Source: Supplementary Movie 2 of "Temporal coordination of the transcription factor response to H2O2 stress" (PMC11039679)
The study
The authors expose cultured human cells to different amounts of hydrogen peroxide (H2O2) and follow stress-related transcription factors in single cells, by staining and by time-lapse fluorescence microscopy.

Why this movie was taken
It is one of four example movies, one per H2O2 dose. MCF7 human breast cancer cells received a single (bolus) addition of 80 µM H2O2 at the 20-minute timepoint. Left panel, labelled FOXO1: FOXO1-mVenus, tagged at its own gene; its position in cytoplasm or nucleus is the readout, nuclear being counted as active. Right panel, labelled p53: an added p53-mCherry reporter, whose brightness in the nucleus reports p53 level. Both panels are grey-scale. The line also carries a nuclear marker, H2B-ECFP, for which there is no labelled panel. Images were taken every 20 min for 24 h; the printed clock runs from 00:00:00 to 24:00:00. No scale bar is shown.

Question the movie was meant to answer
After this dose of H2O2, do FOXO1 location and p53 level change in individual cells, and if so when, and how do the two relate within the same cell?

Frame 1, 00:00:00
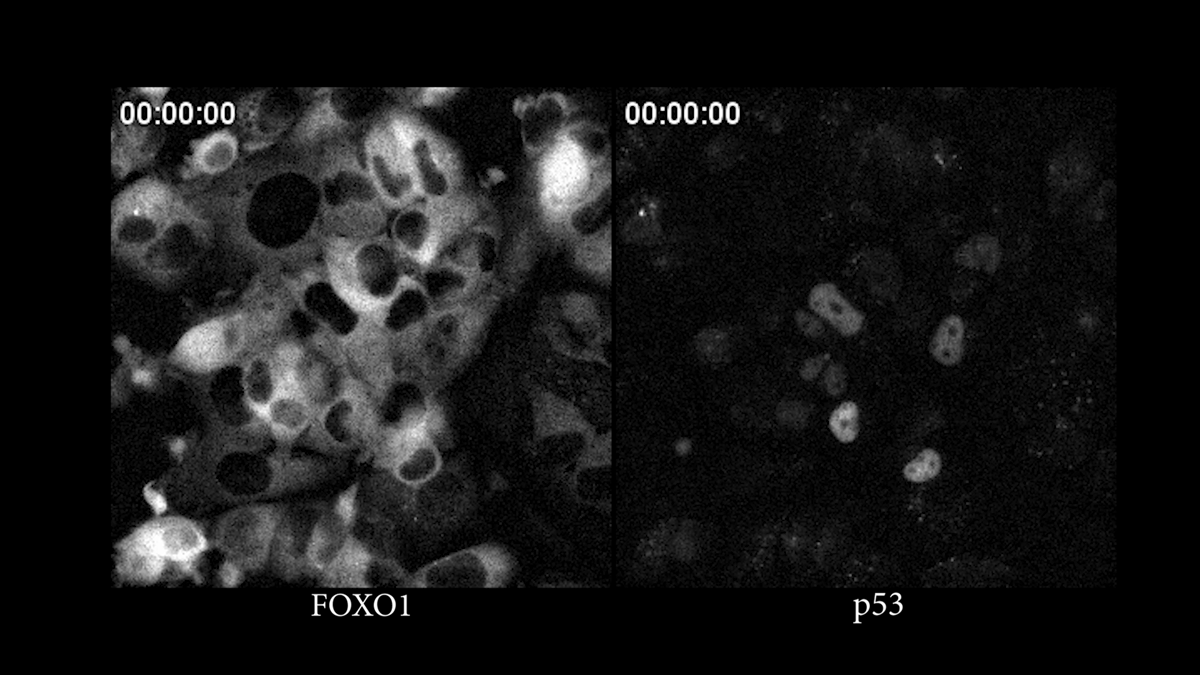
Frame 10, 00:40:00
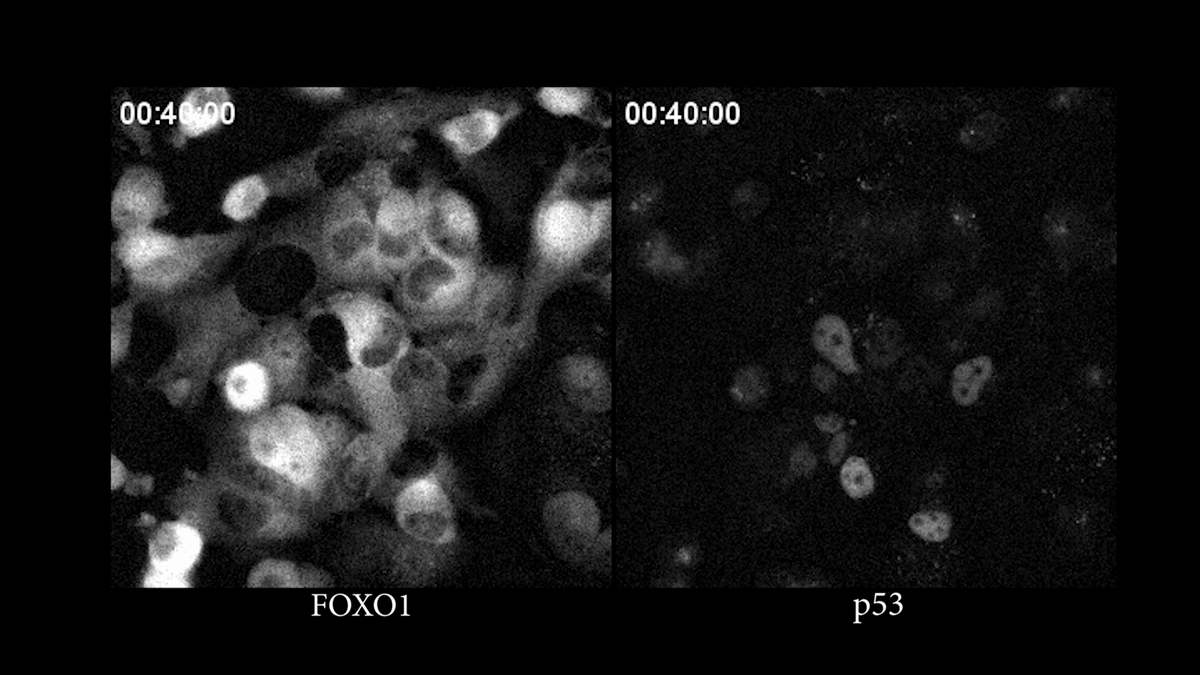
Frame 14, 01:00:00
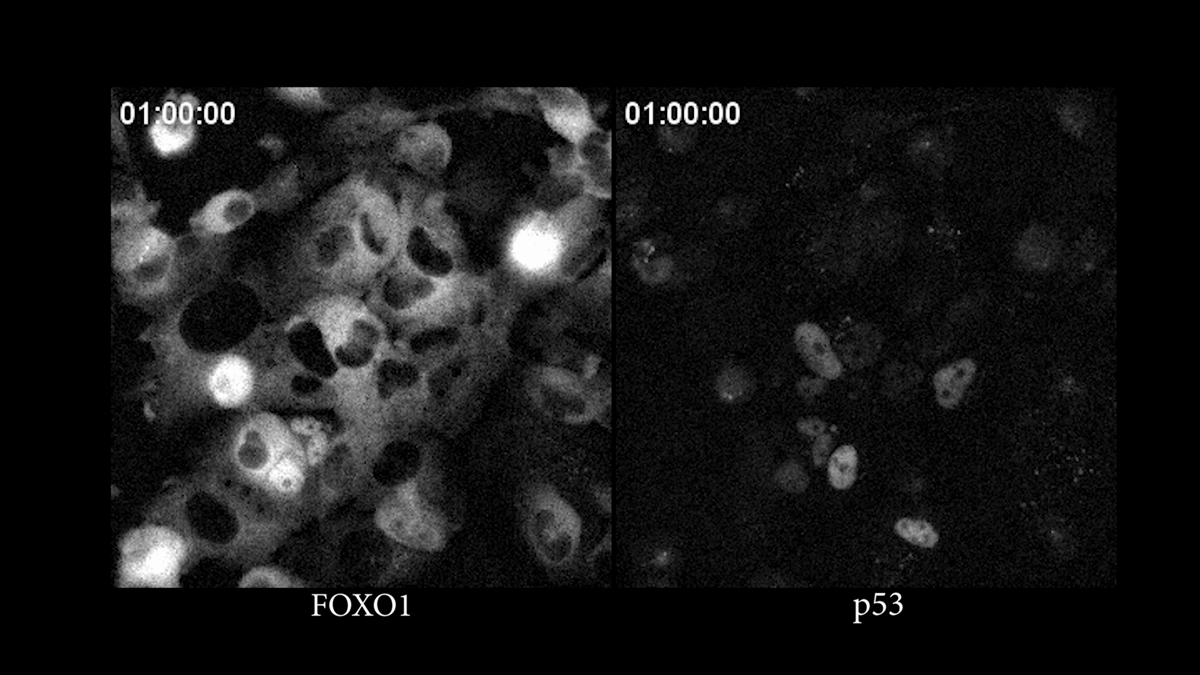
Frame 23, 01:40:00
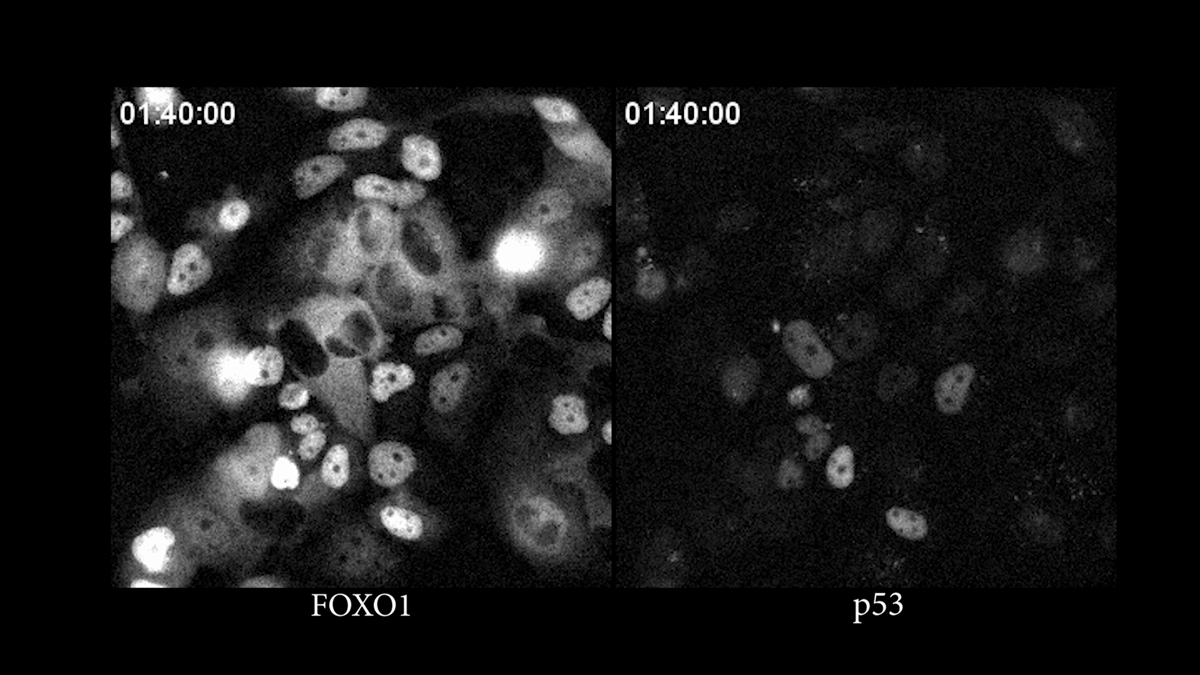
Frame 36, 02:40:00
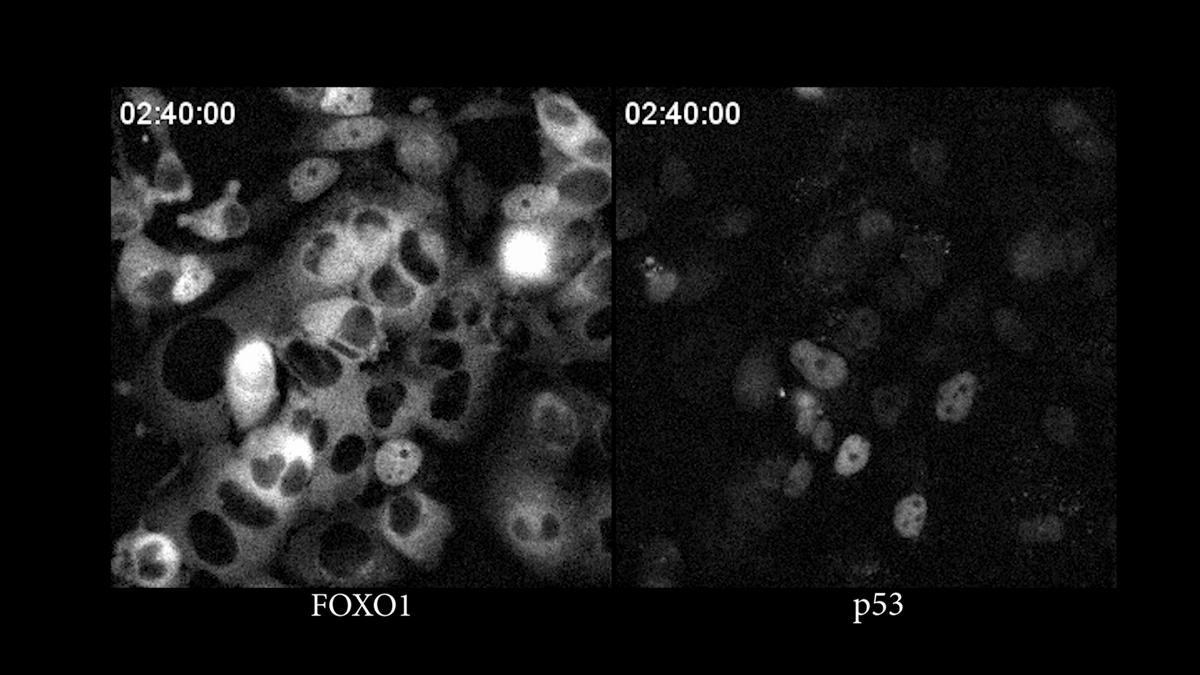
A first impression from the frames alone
Pre-existing p53 neither rises nor clearly falls during the FOXO1 phase, as if its turnover were paused. Seen: these nuclei stay bright with no large p53 change while FOXO1 fills and then leaves them. Established: in unstressed cells p53 turns over quickly, so blocking synthesis alone should make it fall within an hour or so, and blocking degradation alone should make it rise. Inference: high peroxide may restrain synthesis and degradation together, for example translation plus the ubiquitin/proteasome system. That would explain why p53 waits in other cells. The alternative is that these cells carry overexpressed or already stabilised reporter that is insensitive to regulation.

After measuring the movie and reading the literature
Existing p53 stays level while FOXO1 is nuclear
Three of three cells that already held much p53 kept nearly the same amount for 80 minutes as peroxide drove FOXO1 into and out of the nucleus, but whether making and breaking of p53 had stopped was not measured.

What could not be tested comes first: these movies contain no turnover or translation measurement and no untreated control, so the claim that p53 turnover is paused stays open.

What is seen is solid but small. In 3 of 3 p53-bright cells that admit FOXO1 at 80 µM, FOXO1 filled the nucleus by 01:20 and was out by 02:00-02:20. Integrated p53 changed by 1-2% between 01:20 and 02:40, with confidence intervals spanning zero, and by 5% or less with a fixed aperture. Over the reader's longer window all three drift up 8-11%, significantly in two. To check that the method could see change, I injected a fall at the rate that the lower-right cell shows later. It was recovered in 3 of 3 cells, as was an equal rise. The reporter is not permanently insensitive: 3 of 3 nuclei later rise, and 2 of 3 have a usable later fall.

Other doses give mixed support. At 100 and 300 µM, 3 of 5 usable cells are flat with FOXO1 inside, one over more than six hours. The other two are not: one drifts to 0.76, and one falls to 0.77 then rises to 1.8-fold. Four of five first rise 14-51% around FOXO1 entry. At 50 µM the single bright cell rises 1.56-fold and then falls, so a contrast with low dose rests on one cell.

The meaning is limited. If the later fall rate applied early, a block of synthesis alone or removal alone would have been visible, and 3 of 3 cells exclude both. Yet a level is equally flat when both processes stop and when both continue in balance. Two facts loosen the tie to FOXO1: p53 stayed within 10% for 100-180 min after FOXO1 left (3 of 3), and one bright cell that excluded FOXO1 was flat too.

The source paper holds the core. Fig. 2f shows flat median p53 through the FOXO1 phase. Under glucose oxidase, p53 already raised stays mostly constant once FOXO1 enters (Fig. 3 and text), and the model figure draws it. Methods state that cells bright beforehand, under 5%, were left out of the Fig. 2 and 3 heat maps. Translation loss under similar peroxide doses is reported in keratinocytes (PMC10525356), which makes restrained synthesis plausible.

What remains new is a measured single-cell case of a known plateau. Paused turnover is about 25% likely; chase and puromycin experiments in FOXO1-nuclear cells would decide.

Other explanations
Shares for the cause of the plateau, summing to about 100%.
1. Balanced turnover, stabilising signal not yet on: 52%. For: predicts flat; cell A is flat too. Against: published loss of translation at such doses in another line would make normal synthesis surprising. Untested.
2. Synthesis and removal both restrained (the reader's idea): 25%. For: PMC10525356 reports translation loss from 50 µM in HaCaT cells, yet p53 does not fall here; one 300 µM cell stays flat over 6 h. Against: 2 of 5 higher-dose cells are not flat; flat needs no pause. Untested.
3. Reporter stabilised in these cells early on: 18%. For: rare bright cells, ubiquitin-promoter reporter, only two pre-treatment frames. Against permanent insensitivity: 3 of 3 later rise and 2 of 3 later fall. Temporary stability remains possible.
4. Measurement artefact: 5%. Injection, fixed aperture and bleed-through tests speak against it for the plateau; the small early step may be focus.
5. FOXO1 lowering p53 through MDM2 (abstract of PMC11021968) would predict a fall; not seen in 3 of 3 at 80 µM.

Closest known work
Nearest: PMC11039679, the source (opened). Same: p53 raised beforehand is held constant once FOXO1 is nuclear, under glucose oxidase (Fig. 3), and pooled bolus medians are flat (Fig. 2f). Different, and all that is left as new: single-cell tracks of 3 initially bright bolus cells, the sensitivity test, and the limit on one-sided blockage.
PMC10525356 (opened in passages): H2O2 from 50 µM lowers global translation and 100 µM nearly stops NRF2 synthesis in HaCaT cells; no p53 or removal measurement.
PMC5425217 (opened in passages): basal p53 differences between two lines explained by degradation rate; no peroxide.
PMC8452969 (opened in passages): pulse-chase method applied to p53; no peroxide result seen there.
PMC10187433 (preprint of source) and PMC11021968: not opened.

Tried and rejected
First tracker lost L at 00:40, merged it at 01:00 and left it after 04:00; replaced by a drift-corrected tracker checked on overlays. Cell A's integral merges with neighbours and wanders, so only its core aperture is used, to 03:00. R after about 10:00 is crowded. Mean intensity rejected: it dips at FOXO1 exit as the mask grows (L 799 to 1046 px, 01:20 level to 02:20). Core apertures for L and LR fall 9-15% against the two earliest frames for the same shape reason. 100 µM c lost by the tracker. 300 µM c alternates between one and two nuclei; 300 µM d, a rounded bright body, first rose then fell from 83 to about 46; both unusable, and d, if real, would be a further non-flat cell. No untreated movie was available, so bright-cell lifetime without peroxide could not be tested.

